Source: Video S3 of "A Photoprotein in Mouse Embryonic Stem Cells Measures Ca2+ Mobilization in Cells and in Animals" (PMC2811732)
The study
The authors put c-Photina, a jellyfish-derived photoprotein, into mouse embryonic stem cells under a ubiquitous promoter, made a transgenic mouse (PhotoTopo) from them, and test the reporter in differentiated cells, primary cells and explanted tissue.

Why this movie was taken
It is the microscope imaging test on a pancreatic islet isolated from a PhotoTopo mouse, placed on Matrigel-coated glass and loaded with the cofactor coelenterazine (10 µM, 4 h). The photoprotein is targeted to mitochondria and gives off light when it binds calcium. The stimulus is 60 mM KCl, a depolarizing solution, injected from one side; the side is not stated. White on black is emitted light, with no excitation light and no outline of the islet. Single panel, 40x oil objective, intensified CMOS camera, 512 x 512 pixels, acquired at 60 frames/s and then integrated. The printed clock runs from 7 to 23 sec; the injection time on this clock is not stated. No scale bar in the frames.

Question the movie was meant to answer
Is there any light signal during KCl stimulation and, if so, where and when does it appear?

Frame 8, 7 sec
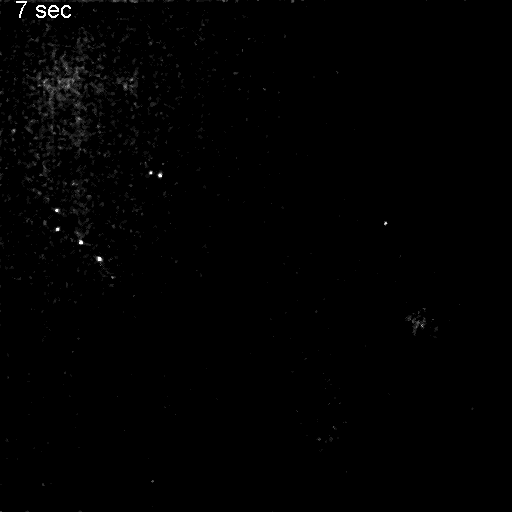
A pancreatic islet is a small cluster of endocrine cells, mostly insulin-secreting beta cells in the mouse, many of them coupled by gap junctions. Normally glucose metabolism closes their K-ATP channels, the membrane depolarizes, voltage-gated calcium channels open, and the calcium that enters triggers insulin release. High KCl bypasses metabolism by depolarizing the membrane directly. Mitochondria take up part of that calcium, mainly through their uniporter, although in mouse islets losing the uniporter pore weakens the KCl response less than the glucose response (PMC7286857). Matrix calcium is known to speed the dehydrogenases that supply ATP for secretion. Here c-Photina, charged with coelenterazine, sits in that matrix and emits light when calcium binds. Each charged molecule is spent when it fires, so brightness reports the rate of discharge, and a later fall need not mean that calcium has dropped. Because the promoter is ubiquitous, non-beta cells could also respond.

The islet is already starting to respond. The clock opens at 0 sec with the field almost dark through 3 sec, as expected if matrix calcium is near rest, though very weak light could lie below the display's black level. A grainy glow then appears on one side at about 4–5 sec and grows nearly threefold each second to 7 sec, so it is a rising discharge rather than a steady baseline. A small, separate patch far from it lights up at 7 sec. Without an injection time, I cannot say how long after KCl this begins. The isolated sharp points look too compact for whole cells and could be detector events.

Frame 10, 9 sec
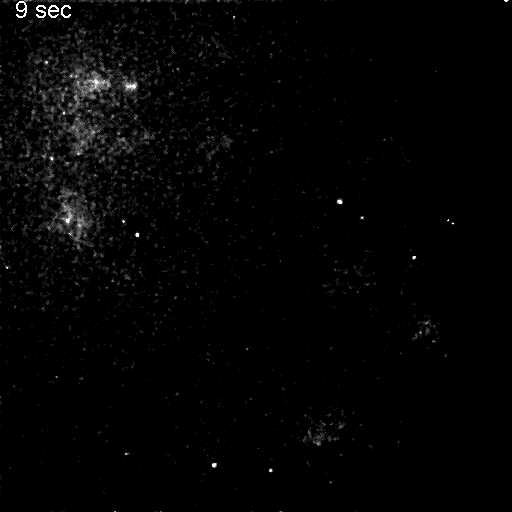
Cells on one side of the field are discharging c-Photina faster, so matrix calcium is probably still rising there; total light grows about threefold in these two seconds. The broad glow brightens and extends, and local foci emerge: two neighbouring ones persist and intensify, while a third builds up at the other end of the glow. High KCl reaching these cells, opening their calcium channels and loading nearby mitochondria would explain this, although mechanical disturbance from the injection could too.

The unevenness may reflect cells differing in calcium entry, uptake or charged reporter; photoprotein emission generally rises steeply with calcium, exaggerating such differences. The diffuse light between foci is probably partly out-of-focus emission from a thick islet.

Across the field, the small separate patch fires a complete early burst: it more than doubles by 8 sec, when it is one of the most distinct sites in the islet, and has mostly faded by 9 sec. A distant lower patch, barely detectable until 8 sec, becomes clear at 9 sec. Far cells are therefore active as early as the main group, which does not fit a simple front of potassium moving away from the glow. The sharp points do not recur in place, supporting detector events.

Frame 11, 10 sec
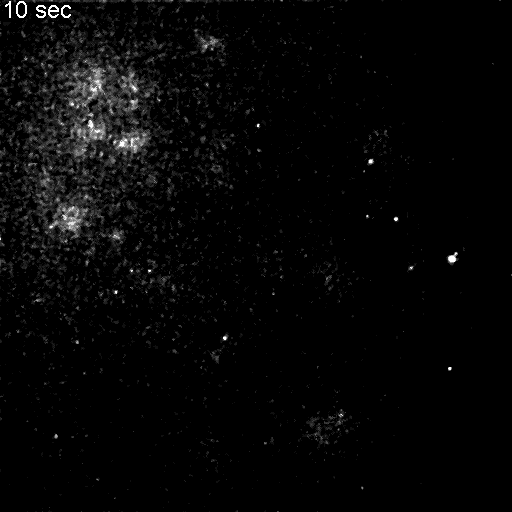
More islet cells are joining the response, so mitochondrial calcium loading is probably spreading by local recruitment. Between the earlier foci, part of the weak glow sharpens into a strong patch and a second appears beside it, both about threefold brighter within a second. The focus at the other end of the glow is still brightening and fills out, and fainter patches emerge beyond the group's edges. The new sites appear on several sides, with no continuous front. Staggered potassium arrival, or different delays before each cell's mitochondria load, would fit this better than a single wave, though one second is too short to exclude one. Without a scale bar, I cannot say whether each patch is one cell or several.

The compact member of the earlier pair has lost part of its intense core and become more diffuse, while the light from the area as a whole holds. Discharge may be easing at its centre as cells or mitochondria around it load, or photon counts may simply be fluctuating. Far across the field, the lower patch holds without much further strengthening, while the small one has vanished, ending its burst; either its charged c-Photina is spent or its matrix calcium has fallen.

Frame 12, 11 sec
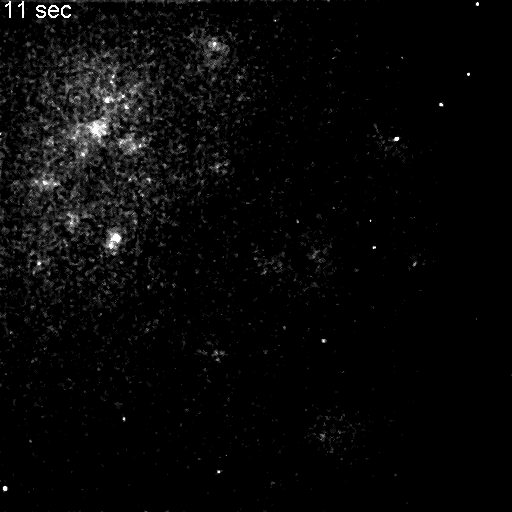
Mitochondrial calcium loading is passing from one group of islet cells to another, with discharge now falling at some sites while it peaks at neighbours. The strongest new emission comes from a small patch below the main glow, faint a second ago and now intensely bright. The cells at the upper edge and along the left flank also brighten where they were only dim, so those weak patches were probably early responders rather than noise. The central patch holds its place and intensifies.

Meanwhile the lower focus, prominent a second ago, has faded by over a third, the upper pair has mostly sunk into the diffuse glow, and the patch beside the center has weakened. Bursts of about two to three seconds with staggered starts suggest cells, or small groups, respond on their own timing; there is still no continuous front. Since high KCl should keep cells depolarized, spent c-Photina could explain the fading, but falling matrix calcium would look the same. A few faint patches appear in the dark area between the main glow and the far side, but the far cells remain weak.

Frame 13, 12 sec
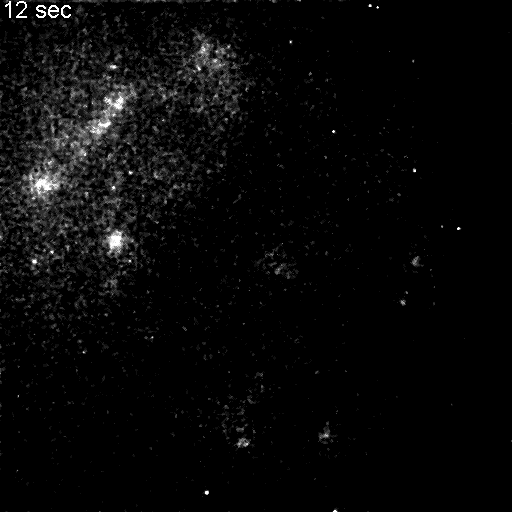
Mitochondrial calcium loading is still shifting among islet cells while the islet's total light approaches its highest level so far, and some cells sustain discharge rather than firing a single brief burst. The left-flank cells, only weakly bright a second ago, double in brightness to form one of the strongest and broadest patches, while the patch below the main glow stays intense and fills out. Charged c-Photina is therefore not yet exhausted there, and calcium probably remains high in those matrices.

The central patch loses some of its intensity as a cluster just above it brightens, giving an oblique chain of active sites, while the patch on its other side sinks into the glow. Gap-junction coupling could link such neighbours, but nearby cells receiving potassium at similar times would look the same. Recruitment still follows no single front: the upper-edge cells emit over a wider area, two small foci appear in the distant lower region, and a faint one emerges on the far side, all while discharge there remains weak.

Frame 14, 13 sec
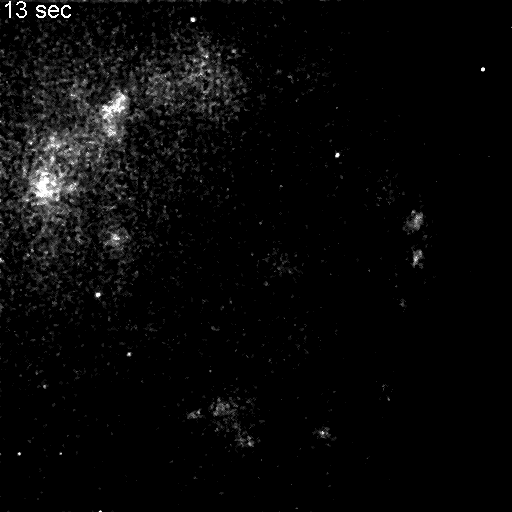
Cells on the far side of the field are now joining the response more clearly, so mitochondrial calcium is probably rising there too. One compact patch appears where the field was dark a second ago, its neighbour brightens to more than double, and the distant lower cells go from small foci to a broader cluster. These far cells lag behind the first strong foci of the main group by about four seconds, but another far patch had already fired and gone by 10 sec, before most of the main group peaked. Distance from the main glow therefore does not set the order, and differing cell sensitivity, or uneven access of potassium to the islet, fits better than a front spreading from the main group.

Within the main group, the cells respond with different durations. The patch below the glow fades to a small core after about two seconds of intense discharge, through either spent c-Photina or falling matrix calcium. The left-flank cells stay bright and spread wider. The cluster above the centre strengthens as the former central patch sinks into the glow, breaking the oblique chain; the upper-edge emission becomes more diffuse.

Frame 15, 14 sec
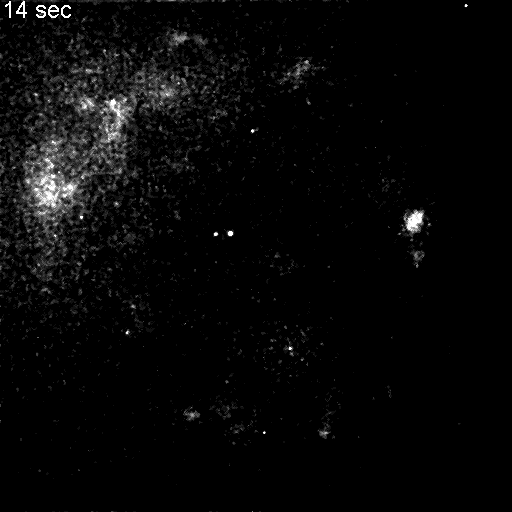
A far-side patch of cells has now moved into rapid c-Photina discharge, probably because its mitochondrial calcium has risen steeply. It goes from moderate to one of the most intense sites within a second, about threefold brighter, having been dark at 12 sec. These cells therefore held plenty of charged reporter while dark, so their late start probably reflects late calcium loading. Its close neighbour dims over the same second, so adjacent sites are not locked together, even if gap junctions couple them. Weak patches brighten beyond the upper edge of the main glow and in the dark middle-lower region, adding sites on several sides. This fits later potassium arrival or slower loading, while the distant lower cells mostly weaken without ever peaking strongly, so no spatial order emerges.

In the main group, the patch below the glow has all but vanished, ending a burst of about three seconds, and the cluster above the centre dims. The left-flank cells still discharge strongly across a broad area, so charged c-Photina remains there and matrix calcium is probably still high.

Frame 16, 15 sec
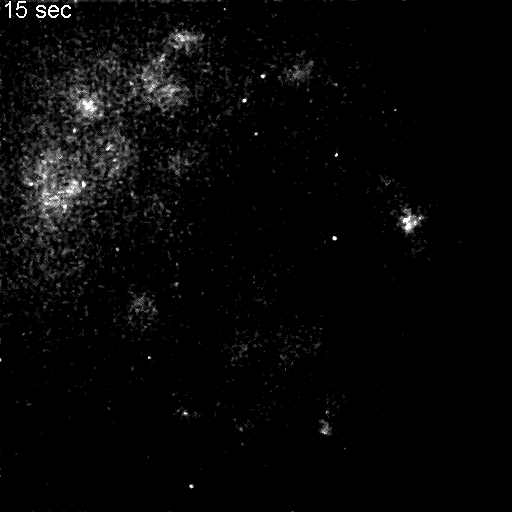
Mitochondrial calcium loading keeps passing between neighbours in the main group, now with a smaller share of the cells near peak discharge. A patch that was moderate a second ago, and has gained light since 13 sec, becomes the most intense site there, just as the cluster beside it, above the centre, loses about two thirds of its light. The upper-edge cells also brighten into a broader, better-defined area. Such opposite changes in adjacent sites argue against one potassium-concentration change driving all cells in step, and fit separate response delays and durations.

The left-flank cells still emit broadly but have lost their intense core after about three seconds. Spent c-Photina or falling matrix calcium could explain this. The far-side patch dims by about a third but is still bright, so it is more than a one-second flash, while its neighbour has almost gone.

Below the main glow, a weak rounded patch gathers, and faint diffuse emission persists in the middle-lower region. Discharge there probably remains slow, because of modest calcium, little charged reporter or depth out of focus.

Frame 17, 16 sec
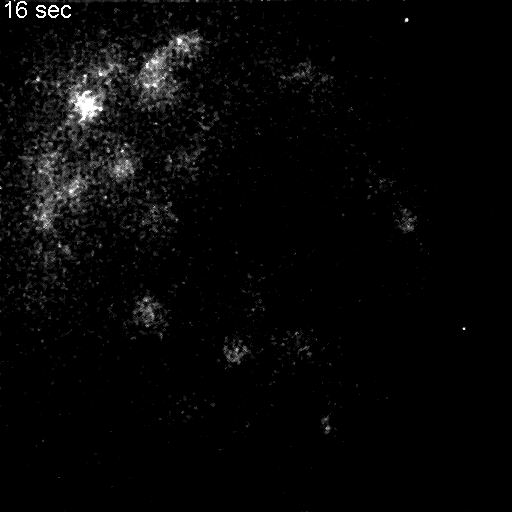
One site in the main group is now discharging c-Photina very fast while several earlier responders run down, so peak mitochondrial calcium loading still seems to move from place to place. The patch that became the strongest there a second ago grows wider and much more intense, saturating the display at its core. It does not rise alone: the upper-edge cells beside it gain about half again and draw into a curved band, and a patch below it nearly doubles. Only some neighbours rise, however, so the recruitment stays local. Such surges fit the steep dependence of photoprotein emission on calcium, which can turn a modest further rise into a large jump in light.

The left-flank cells' broad emission dims overall and breaks into smaller patches, some fading and others brightening, so that area probably holds several cells or groups with different remaining charge or calcium. The far-side patch fades sharply after about two seconds of intense emission.

In the middle-lower region, part of the diffuse emission gathers into a compact patch, about fivefold brighter, and the rounded patch below the main glow more than doubles. These cells are therefore late responders whose discharge is still accelerating.

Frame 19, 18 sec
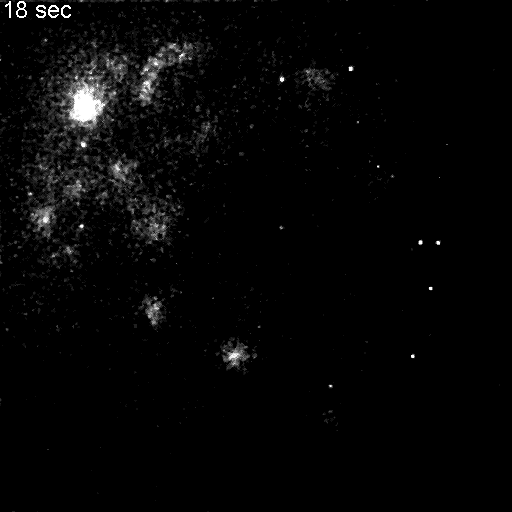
A second set of sites surges together around 17 sec, lifting the islet's total light slightly before it falls at 18 sec, so some cells load their mitochondria only now. The strongest patch in the main group keeps its lead: its bright area widens by about half to 17 sec and then hardly more, so its discharge is probably levelling off near its peak. Its core saturates the display, hiding any further change. Charged reporter has lasted there for several seconds, and matrix calcium is probably high. A damaged cell flooding with calcium could look the same, and scattered light probably exaggerates its width.

The upper-edge cells brighten at 17 sec into a sharply defined curved band, perhaps a row of cells or one elongated cell, then dim and thin. The left-flank cells split into three foci that also peak at 17 sec, with one still prominent at 18 sec.

Other late responders are still gaining: a patch at the lower inner edge of the main group emerges from the weak glow, and the compact middle-lower patch more than doubles. The rounded patch between them brightens, then narrows and eases. A faint far patch beyond the upper edge strengthens, while the bright far-side patch is gone and the distant lower cells have almost faded. Spent reporter or falling calcium could explain these losses.

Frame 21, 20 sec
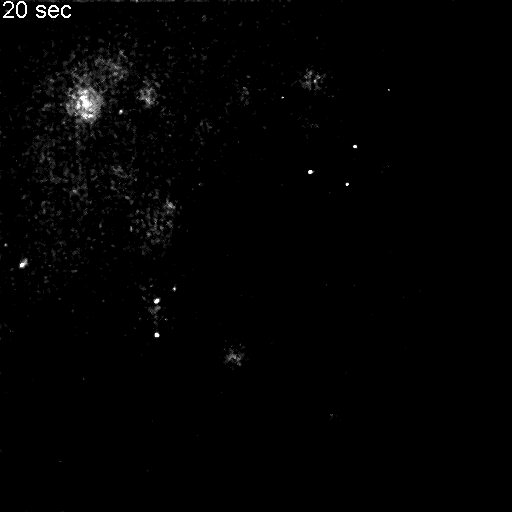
The islet's response is now running down almost everywhere, with total light down to about a third of its 18 sec level and no strong new site taking over. Even the strongest site passes its peak: its saturated core shrinks over two seconds to a grainy, rounded patch, and the halo around it fades too, so much of its earlier width was probably scattered light. The left-flank focus disappears, and the late responders at the lower inner edge and in the middle-lower region dim together.

Earlier fading was staggered; this broad decline could reflect a shared fall in matrix calcium, for example if calcium channels inactivate or the injected potassium dilutes. Exhaustion of charged c-Photina with few cells left to recruit would look much the same.

The curved upper-edge band loses its outer part while its inner end persists as a compact patch; such separate timing favours several cells over one elongated cell. A weak far patch beyond the upper edge still gains at 19 sec before it too declines at 20 sec, making it one of the last responders. Its late start shows that a few cells were still being recruited as most of the islet faded.

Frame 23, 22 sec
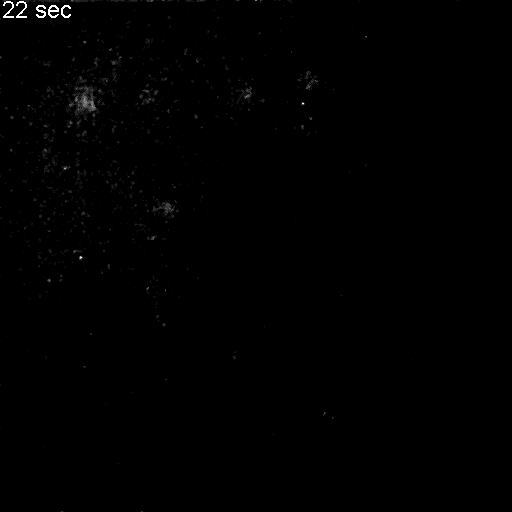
The islet's light response is nearly over: c-Photina discharge keeps falling at almost every site, total light roughly halves each second, and no cell group takes over. The strongest site dims steadily through both seconds to a small, weak patch, still the brightest in the islet. The inner end of the upper-edge band nearly disappears, the middle-lower patch is almost gone, and the diffuse glow thins.

The decline is uneven. At the lower inner edge, the broad emission drops away but a small spot persists, so a few cells there probably keep some charged reporter and raised matrix calcium. A faint patch between the main group and the far side holds or even gains slightly while the rest falls, so discharge is not being switched off everywhere at once. The weak far patch beyond the upper edge, by contrast, dims with the majority.

A shared fall in matrix calcium or spent reporter remains possible. In aequorin work, permeabilizing cells with digitonin in the presence of calcium releases the remaining counts and shows how much charged reporter was left (PMC4537489); without that test, darkness here does not show that calcium has returned to rest.

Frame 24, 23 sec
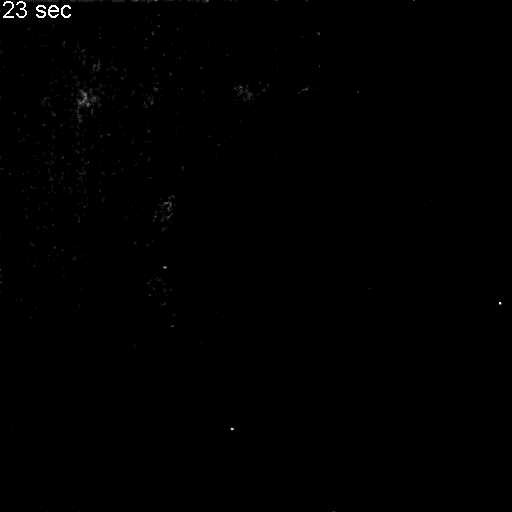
The islet's light response is ending in a slow tail, with only residual c-Photina discharge at sites that were already active. The strongest site loses more than half of its light within the second but remains brightest. The cells at the lower inner edge and the faint group between the main glow and the far side still emit weakly, while the far-side patch almost disappears. Recurring emission in place separates these cells from the sharp points, which again appear at new positions. The ring-like texture at the lower inner edge rests on too few photons to be read as mitochondrial arrangement.

Over the movie so far, light rises from a nearly dark field after about 4 sec, mainly in one group of cells, and passes between sites in staggered bursts mostly two to four seconds long. Far cells fire both early, at 7–9 sec, and late, at 13–15 sec, and cells between them and the main group come later still, so no single front crosses the islet. Light then wanes broadly after about 18 sec. That fits mitochondrial calcium loading with cell-specific timing during KCl stimulation. Without the injection time, an unstimulated control or a test for remaining reporter, neither the response delay nor calcium recovery can be established.

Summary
High KCl depolarizes islet cells directly and opens voltage-gated calcium channels; mitochondria take up part of the calcium that enters. There, coelenterazine-charged c-Photina emits light as calcium binds, each charged molecule firing once, so brightness reports discharge rate rather than calcium level alone. The clock opens at 0 sec with the field almost dark; a glow appears on one side at about 4–5 sec and grows nearly threefold each second to 7 sec. One small far patch fires its whole burst at 7–9 sec. From 9 to 13 sec more sites in the main group join in, discharge passes between them in staggered bursts of mostly two to four seconds, and total light reaches its maximum at 12–13 sec. Other far cells respond clearly at 13 sec, and one patch becomes intense at 14–15 sec. One site in the main group rises from 13 sec to become the brightest at 16–18 sec, and a second set of cells surges around 17 sec, including late responders between the main group and the distant lower cells. Discharge then roughly halves each second, leaving a weak tail at 23 sec that is nearly gone by about 28 sec. Differing calcium entry, uptake and charged reporter probably produce the patchwork, together with staggered potassium arrival.

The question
Yes, there is a light signal, and where it appears is fairly clear; when is known only on the printed clock. Light rises from a nearly dark field after about 4 sec, so the 7 sec glow is already part of the rise. Emission recurs in place mostly in one group of cells, appears at separate far sites at 7–9 and 13–15 sec, is strongest overall at 12–13 sec, and is most intense at one site at about 17–18 sec before waning by 20–23 sec. Without the injection time, the delay after KCl is unknown. The dark opening seconds serve as a baseline within the movie, but they are few and no mock injection is shown, so KCl as the cause is likely rather than proven. Without an islet outline or scale bar, sites cannot be assigned to single cells.

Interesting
First, neighbours burst out of step: at 15 sec one patch surges as the one beside it loses about two thirds of its light. Far cells also fire both before and after most of the main group, so potassium spreading as one front is not enough. Mitochondrial loading may be timed cell by cell despite electrical coupling. I am moderately sure of the asynchrony, less of its cause. Uniform KCl perfusion with simultaneous cytosolic calcium imaging, with and without a gap-junction blocker, would separate potassium arrival, calcium entry and uptake.

Second, one site stays above half of its peak light for about six seconds, roughly twice as long as most others, and its core saturates the display. It could have strong uptake, abundant charged reporter, or membrane damage; the long burst is clear, its meaning is not. A viability dye, an uptake inhibitor and final permeabilization in excess calcium to measure remaining reporter would help.

Third, a curved band at the upper edge is brightest at 17 sec and later shrinks to its inner end, with its two ends fading at different times. It could be a row of endocrine cells or a non-beta structure such as a vessel, since the promoter is ubiquitous. My confidence is low; staining the same islet for insulin, glucagon and endothelial markers would test it.

